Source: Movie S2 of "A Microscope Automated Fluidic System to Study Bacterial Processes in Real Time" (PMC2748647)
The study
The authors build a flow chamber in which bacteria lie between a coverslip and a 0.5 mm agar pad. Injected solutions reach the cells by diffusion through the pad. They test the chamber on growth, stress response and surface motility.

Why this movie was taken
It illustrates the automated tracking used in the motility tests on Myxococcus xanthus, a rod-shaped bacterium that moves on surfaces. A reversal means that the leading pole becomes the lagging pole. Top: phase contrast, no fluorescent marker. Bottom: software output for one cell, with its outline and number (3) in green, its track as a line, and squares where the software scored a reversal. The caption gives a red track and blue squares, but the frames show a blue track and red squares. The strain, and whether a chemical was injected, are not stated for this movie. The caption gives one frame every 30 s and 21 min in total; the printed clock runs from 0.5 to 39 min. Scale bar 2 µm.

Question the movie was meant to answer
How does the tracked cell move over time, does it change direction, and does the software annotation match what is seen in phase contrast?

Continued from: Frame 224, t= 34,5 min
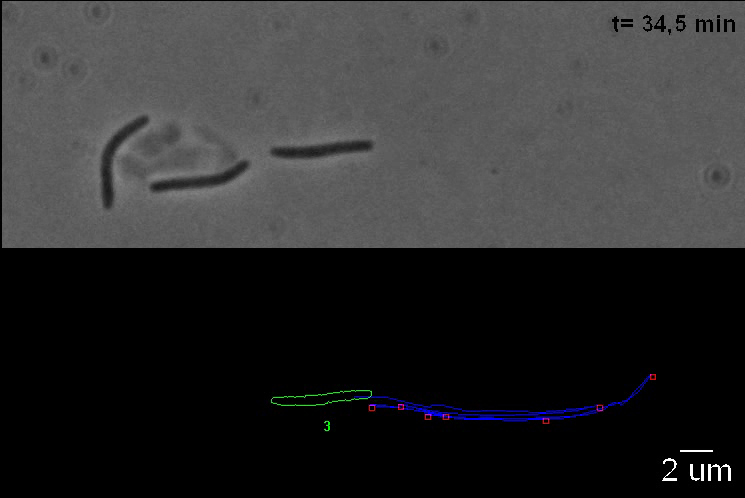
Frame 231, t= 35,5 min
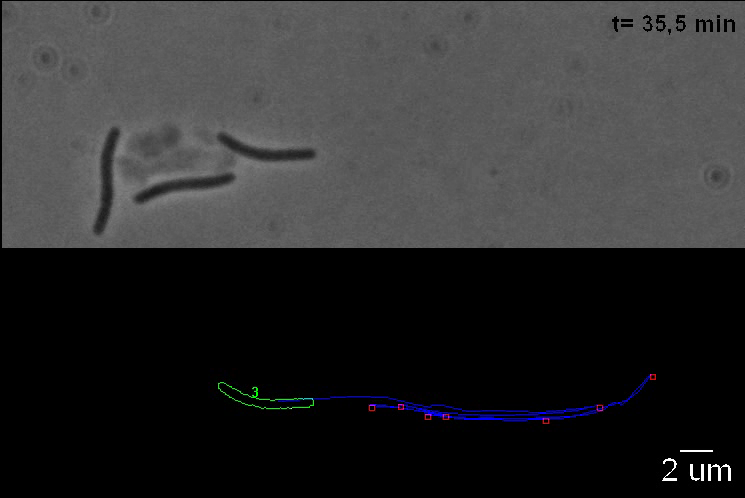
Cell 3 reaches the clump and steers along its edge without swapping poles. Both ends advance about 2.6 µm by 35 min, then only about 1 µm, while the front bends away from the middle cell and the rear still follows. Slowing on arrival fits extra drag or a partial block by the debris, although cell 3 has also slowed on open ground. Agl–Glt thrust probably continues, and its polarity has now held for about 6.5 min. The software correctly adds no square.

The middle cell, which had been edging toward cell 3's path, backs up about 0.7 µm and then 0.4 µm, most simply by reversing. It leaves a visible gap, so cell 3 does not appear to push it; the coincidence does not establish signalling, since this cell has reversed in isolation before.

The upper cell glides on about 0.8–0.9 µm per 30 s and straightens as its rear comes off the clump's edge, suggesting that its sharp bend was largely elastic.

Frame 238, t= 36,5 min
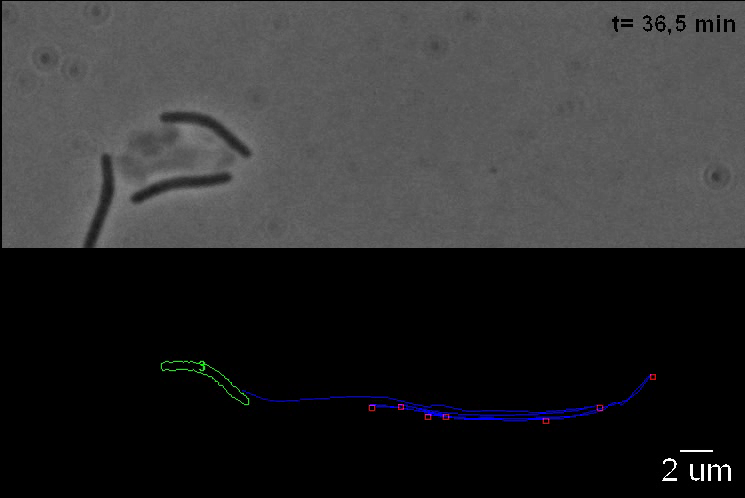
Cell 3 regains speed and wraps around the clump without swapping poles. Both ends advance about 1.7 µm by 36 min and 2.4 µm by 36.5 min, so its slowdown on arrival was temporary and Agl–Glt thrust probably kept driving the same pole, now for about 7.5 min since the seventh reversal. The front first steers outward, then curves back along the clump's far edge while the rear follows through the old bend. Simple deflection by an obstacle could explain the first turn, but less easily the turn back; adhesion to the debris, a slime trail left by another cell or ordinary front bending are possible. The software follows the changing body shape and correctly adds no square.

The upper cell keeps its polarity and glides on about 0.9 µm per 30 s, its leading end starting to leave the field. The middle cell's retreat has ended: it shifts no more than about 0.3 µm, so the three cells still move independently even when close together.

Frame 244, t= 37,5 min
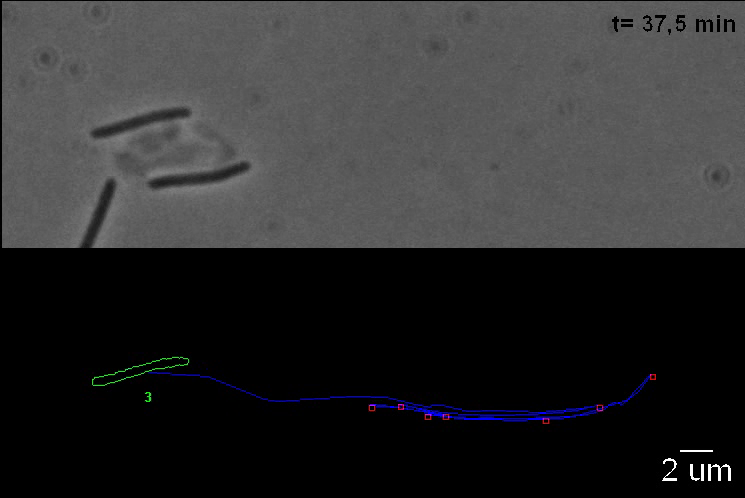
Cell 3 finishes rounding the clump in its fastest step yet, then nearly stops, with the same pole leading about 8.5 min after the seventh reversal. Both ends advance about 3.9 µm by 37 min, near 8 µm/min, but only about 0.6 µm by 37.5 min. Release from clump drag, or a pilus retraction adding to Agl–Glt thrust, could explain the burst. Elastic straightening alone cannot, because both poles move forward by more than half a body length. The rear passes through the old bend while the front curves back around the debris. Earlier stalls ended without reversal, so this one does not yet indicate an MglA–MglB swap. The software correctly adds no square; its track trails the outline by one 30 s step.

The middle cell changes direction again, most simply by reversing: it glides about 0.4 µm, then 0.9–1.0 µm, along the clump toward ground cell 3 has vacated. A slime trail there is possible but unseen. The upper cell keeps leaving the field at 0.7–0.9 µm per step, its bend straightening out.

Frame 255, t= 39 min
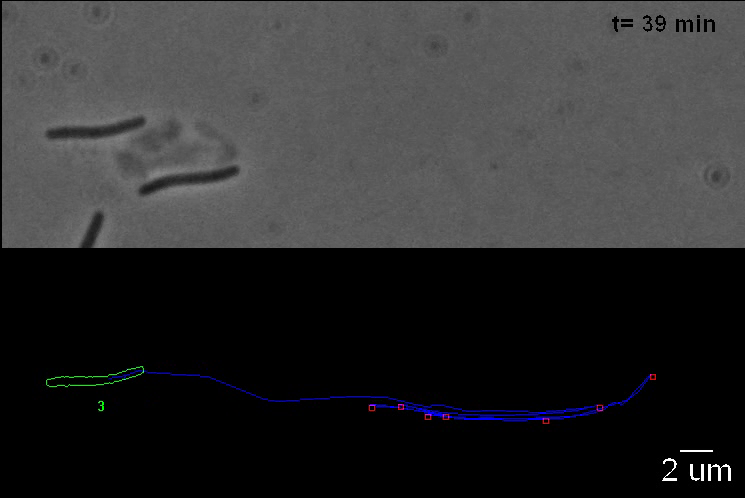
Cell 3 resumes steady gliding without reversing and leaves the clump behind. Both ends advance about 0.9–1.0 µm in each 30 s step, close to its pace at the start, so its last near-stop was another temporary loss of net thrust. Its front bends aside and then straightens, again steering without a pole swap.

This last run has held one polarity for about 10 min, against 1.5–5 min for runs between scored reversals. MglA–MglB switching is therefore irregular; chance, weaker Frz signalling or contact with the clump could lengthen a run. The software's seven squares match the seven reversals visible in phase contrast.

The middle cell advances about 1.2 µm with its front bending around the clump, then backs up about 1.9 µm by 38.5 min and stops. Its rear retreats past its 37.5 min position, which favours reversal over elastic recoil alone. The upper cell keeps leaving the field at about 0.6–0.9 µm per step, so the three cells remain independent.

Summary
*Myxococcus xanthus* glides along its long axis behind one leading pole. In other work, Agl–Glt adhesion sites push single cells, and reversal follows when MglA and MglB swap poles under Frz control. None of these proteins is visible here, and the unstated strain means pili cannot be excluded.

Cell 3 glided outward at roughly 1–2 µm/min, steering with its flexible front. It turned back at about 9 min, after moving some 11 µm. It then shuttled along nearly the same path, reversing at about 14, 17.5, 22, 23.5, 25 and 29 min. It stalled near 32.5 min, recovered without reversing, rounded the debris clump at 35–37 min and was still gliding at 39 min, about 23 µm from its start.

The middle cell moved about 1.7 µm away from the clump by 1.5 min, stood still for about 5 min, then reversed at about 7 min and ran back along the clump's edge. It stayed there, shuttling over short distances. The upper cell left by about 6 min; a cell from that border, possibly the same one, later moved back and forth there, rounded the clump and was leaving the field at the end.

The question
The movie answers this clearly for cell 3. The cell moves almost continuously but unevenly, and it changes direction seven times by exchanging leading and lagging poles, without turning its body around. The steps around 9–9.5, 14–15, 17.5–18, 22–26 and 29–29.5 min show the reversals. The squares accumulate to match: none at 8.5 min, three at 21 min and seven at 33.5 min. Each lies within about 0.3 µm of a mid-body turning point and first appears one 30 s image after the turn; none marks the steering bends or stalls, including those at 32.5 and 37.5 min. Brief reversals between 30 s frames could be missed by both eye and software. One tracked cell cannot establish general accuracy or explain why it reversed.

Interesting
1. Cell 3's polarity switching is irregular: runs between reversals lasted 1.5–5 min, all at or below the short end of the 5–15 min used to model wild-type cells (PMC2230681), yet the opening and closing runs lasted at least 8.5 and 10 min. The long opening run, on open ground, means clump contact is not needed for persistence. Chance or changing Frz activity could explain this. The variation is clear, its cause unknown. Test: run-length statistics from many wild-type and *frz* cells, with labelled MglA.

2. Speed and polarity can separate: cell 3 nearly stopped at 32.5 and 37.5 min but kept its leading pole, whereas near-stops before 9, 17.5 and 22 min did lead into reversals. A pause is known from other work during MglA–MglB exchange (PMC6876712), so some stalls could also be pole swaps that failed, but a passing loss of thrust or rise in drag would look the same. I am fairly confident of the separation, not the cause. Test: image labelled MglA and AglZ during stalls, and compare a *pilA* mutant.

3. The middle cell stayed at or beside the clump for the whole movie and repeatedly reversed there, while two others rounded it. Adhesion, or reversals too frequent for escape, could hold it. In other work, contact with prey stimulates reversals that trap cells in prey colonies (PMC4880591), but what this clump consists of is unknown. Confidence is low, from one cell. Test: place cells beside inert or sticky beads or prey, using wild-type and non-reversing strains.

